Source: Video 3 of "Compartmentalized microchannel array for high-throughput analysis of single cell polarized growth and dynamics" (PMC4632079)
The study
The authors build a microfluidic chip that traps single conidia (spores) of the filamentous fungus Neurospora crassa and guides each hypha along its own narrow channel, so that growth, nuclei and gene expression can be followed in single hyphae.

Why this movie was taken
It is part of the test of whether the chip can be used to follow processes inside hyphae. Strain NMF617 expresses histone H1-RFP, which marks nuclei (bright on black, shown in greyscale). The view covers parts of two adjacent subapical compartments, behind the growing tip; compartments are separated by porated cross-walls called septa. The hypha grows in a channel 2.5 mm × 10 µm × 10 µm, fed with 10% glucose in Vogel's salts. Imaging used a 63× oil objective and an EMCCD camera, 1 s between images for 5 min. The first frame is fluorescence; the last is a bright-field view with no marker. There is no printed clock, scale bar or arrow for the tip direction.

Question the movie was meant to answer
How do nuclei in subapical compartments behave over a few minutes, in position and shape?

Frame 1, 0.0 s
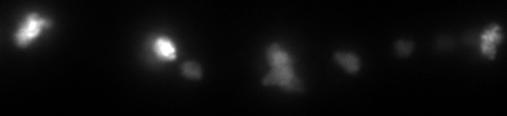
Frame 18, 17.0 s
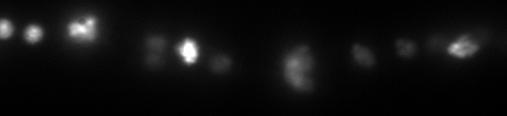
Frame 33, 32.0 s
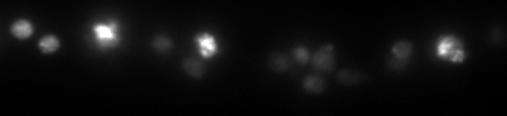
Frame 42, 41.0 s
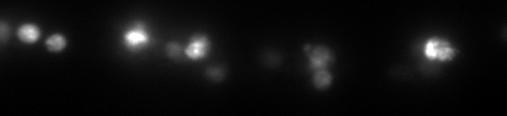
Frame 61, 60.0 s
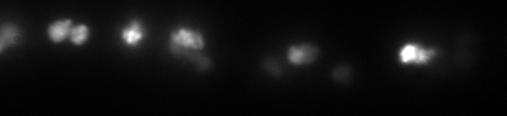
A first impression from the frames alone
One nucleus shuttles back and forth over minutes with a half-period near 85-90 s instead of drifting. Seen: followed across the contact sheets, this nucleus moves toward the septum from 0 to about 77 s, outward to about 165 s, back toward the septum to about 250 s, then outward again to 299 s. Each leg covers roughly two to four nuclear diameters. Short stalls and reversals sit on top of it (about 94 and 117-123 s), but the envelope has three turns at fairly even spacing. Its net displacement over 5 min is small, while dim neighbours pass it. The notes describe each reversal but not this slow rhythm. Inference: it could be orbiting in a recirculating eddy, be loosely tethered, be confined by vacuoles, or follow a slow pressure oscillation in the hypha. Fewer than two cycles are recorded, so periodicity is only suggested.

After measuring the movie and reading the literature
One fungal nucleus wanders back and forth irregularly
A bright nucleus behind the tip of a fungal thread really does move back and forth several micrometres over five minutes, but with fewer than two cycles the record cannot show a rhythm, and the paper already describes such irregular back-and-forth motion.

Tests this claim needs and cannot have: a longer record, a second subapical hypha, depth, and an inert cytoplasmic tracer. What follows is one nucleus in one hypha, with two full intervals between large turns.

The movement is real. The far-compartment nucleus with coarse, bright chromatin is one object throughout: two trackers agree and close frames show no exchange of identity. It travels 7.5 um rearward toward the septum, 6.0 um tipward, 4.8 um rearward and 3.6 um tipward, turning at 73, 173 and 253 s and ending 2.7 um from its start after a 33 um path. Smaller reversals occur at 96, 117, 263 and 275 s, and the last inner turn is double, so the second interval is 80 or 102 s.

A rhythm is not shown. The nucleus forgets its velocity within about 5-10 s. A random walk with that persistence matches or exceeds the dominant 150 s component in 23-81% of simulations. Given three large turns, 15-23% are as evenly spaced. One measure leans the other way: three or more turns this even arise in only 3-6% of simulations, with threshold and nucleus picked after looking. Nor is a rhythm refuted: planted 180 s oscillations were missed almost always by the spectral test and in 19-89% of cases by the evenness test.

Its relation to its surroundings changes. For the first 73 s it goes rearward while the averages for its compartment and the one behind move tipward. Afterwards it follows the rest of its compartment (r = 0.68 against a null range of -0.38 to 0.35), even when everything within 60 px is left out. The cut was chosen after looking, and the tipward surge in the last 25 s contributes. So carriage by common movement is likely for part of the track, but it cannot explain the first leg, and three long-tracked neighbours do not share its turning times. Loops of constant sense were not found, but without depth an eddy survives weakly. Tethering, crowding and motor pulling are untested.

In Video 2 apical nuclei advance without reversing as a group.

The paper already reports 'irregular oscillation (back-and-forth motion)' in subapical nuclei from this movie, with a 33 s example and 50 s stills that include this nucleus. Oscillatory nuclei are also described in Neurospora trichogynes, with microtubules and dynein proposed. What remains new is one quantified five-minute track.

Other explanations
SHARED COMPARTMENT MOTION OR FLOW (about 45% as a contributor; about 8% as a periodic pressure rhythm). For: from 73 s on the nucleus's velocity follows the rest of its compartment, r = 0.68 (null 5-95%: -0.38 to 0.35). This survives leaving out everything within 60 px of it (0.68), using only x 220-340 (0.61) or x 300-400 (0.74). The mean direction matches in 3 of 4 legs. Against: on leg 1 (0-73 s) it goes rearward (-1.24 px/s) while far (+0.61) and near (+1.04) material moves tipward, so over the whole record r is only 0.06. Adjacent material is opposed on leg 2 (-0.30 against +0.72). The cut at 73 s was chosen after looking; r rises with later cuts (0.12 at 0 s, 0.60 at 40 s, 0.74 at 100 s; inner region) and is weaker for 73-253 s (0.30 to 0.63, partly inside nulls), so the common final tipward surge carries part of it. 'Flow' here is motion of other nuclei, not a tracer. Method control: the target's own flow matches its track (r = 0.96) and a planted half-strength shared motion is detected (p = 0.00).

EDDY OR ORBIT (about 10%). Loop areas change sign (+391, -198, +27), but the nucleus does sit lower on leg 1, opposed neighbours suit local shear, and depth is unmeasured.

TETHER OR VACUOLE CONFINEMENT (about 30%, compatible with the main reading). For: small net motion; granules at x 360-500 in the final bright-field frame. Against: an unconfined walk also gives the range.

INDIVIDUAL CLOCK (about 7%): under two cycles, low-powered tests.

ARTEFACT (<3%): swap not seen; uniform stage drift excluded by opposed motion on leg 1; 62 frames have more than 10 near-saturated pixels but both trackers agree.

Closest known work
NEAREST: PMC4632079 (source, opened). Same: irregular oscillation of subapical N. crassa nuclei in this very movie. Left as new: a five-minute quantified track of one nucleus, and its change from opposing to following its compartment.

PMC8509652 (opened, passages), N. crassa trichogynes with histone markers. Same: resident female nuclei switch from forward to 'oscillatory' motion; it cites microtubule drugs and dynein-dynactin ropy mutants as altering oscillation. Differs: sexual hyphae; no period in the passages read.

PMC6775453 (opened, passages), Phytophthora: active single-nucleus rerouting on top of passive flow. It cites periodic inversion of mass nuclear flow in Aspergillus nidulans and osmotic reversal in Neurospora. Differs: oomycete, no slow single-nucleus oscillation.

PMC7600787 (opened, passages), review: mentions 'eddy currents' and microtubule-associated nuclear repulsion; no matching track.

PMC2694278 (opened, passages): fast Neurospora streaming; no help on reversals.

Not in the open collection, content unchecked: PMC2794216 (Ramos-Garcia 2009), and PMC3746888 and PMC5328618, tried from memory.

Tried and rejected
WITHDRAWN: my first draft said the nucleus moves independently of its compartment throughout. That holds only for leg 1 (1 of 4 legs against the far-compartment average); after 73 s it follows the compartment.

Identity swap rejected. Uniform stage drift rejected (leg 1). Closed orbit of constant sense not supported. Sharpness as depth proxy uninformative (r = -0.17 with x).

Neighbour velocity correlations are mixed (8 s smoothing): C -0.84, N -0.79, A1 -0.49, B -0.32, A2 -0.09, F -0.01, I 0.08, H 0.14, J 0.54, G 0.75. Segments are short with few independent samples; some automatic tracks jumped between nuclei (D, parts of A, E, K, L, M), and trimmed segments may still contain swaps.

Turn-count columns of a check included a spurious turn at 1 s and are not used; a check replaces them. The spectral comparison has almost no power for a 180 s period.

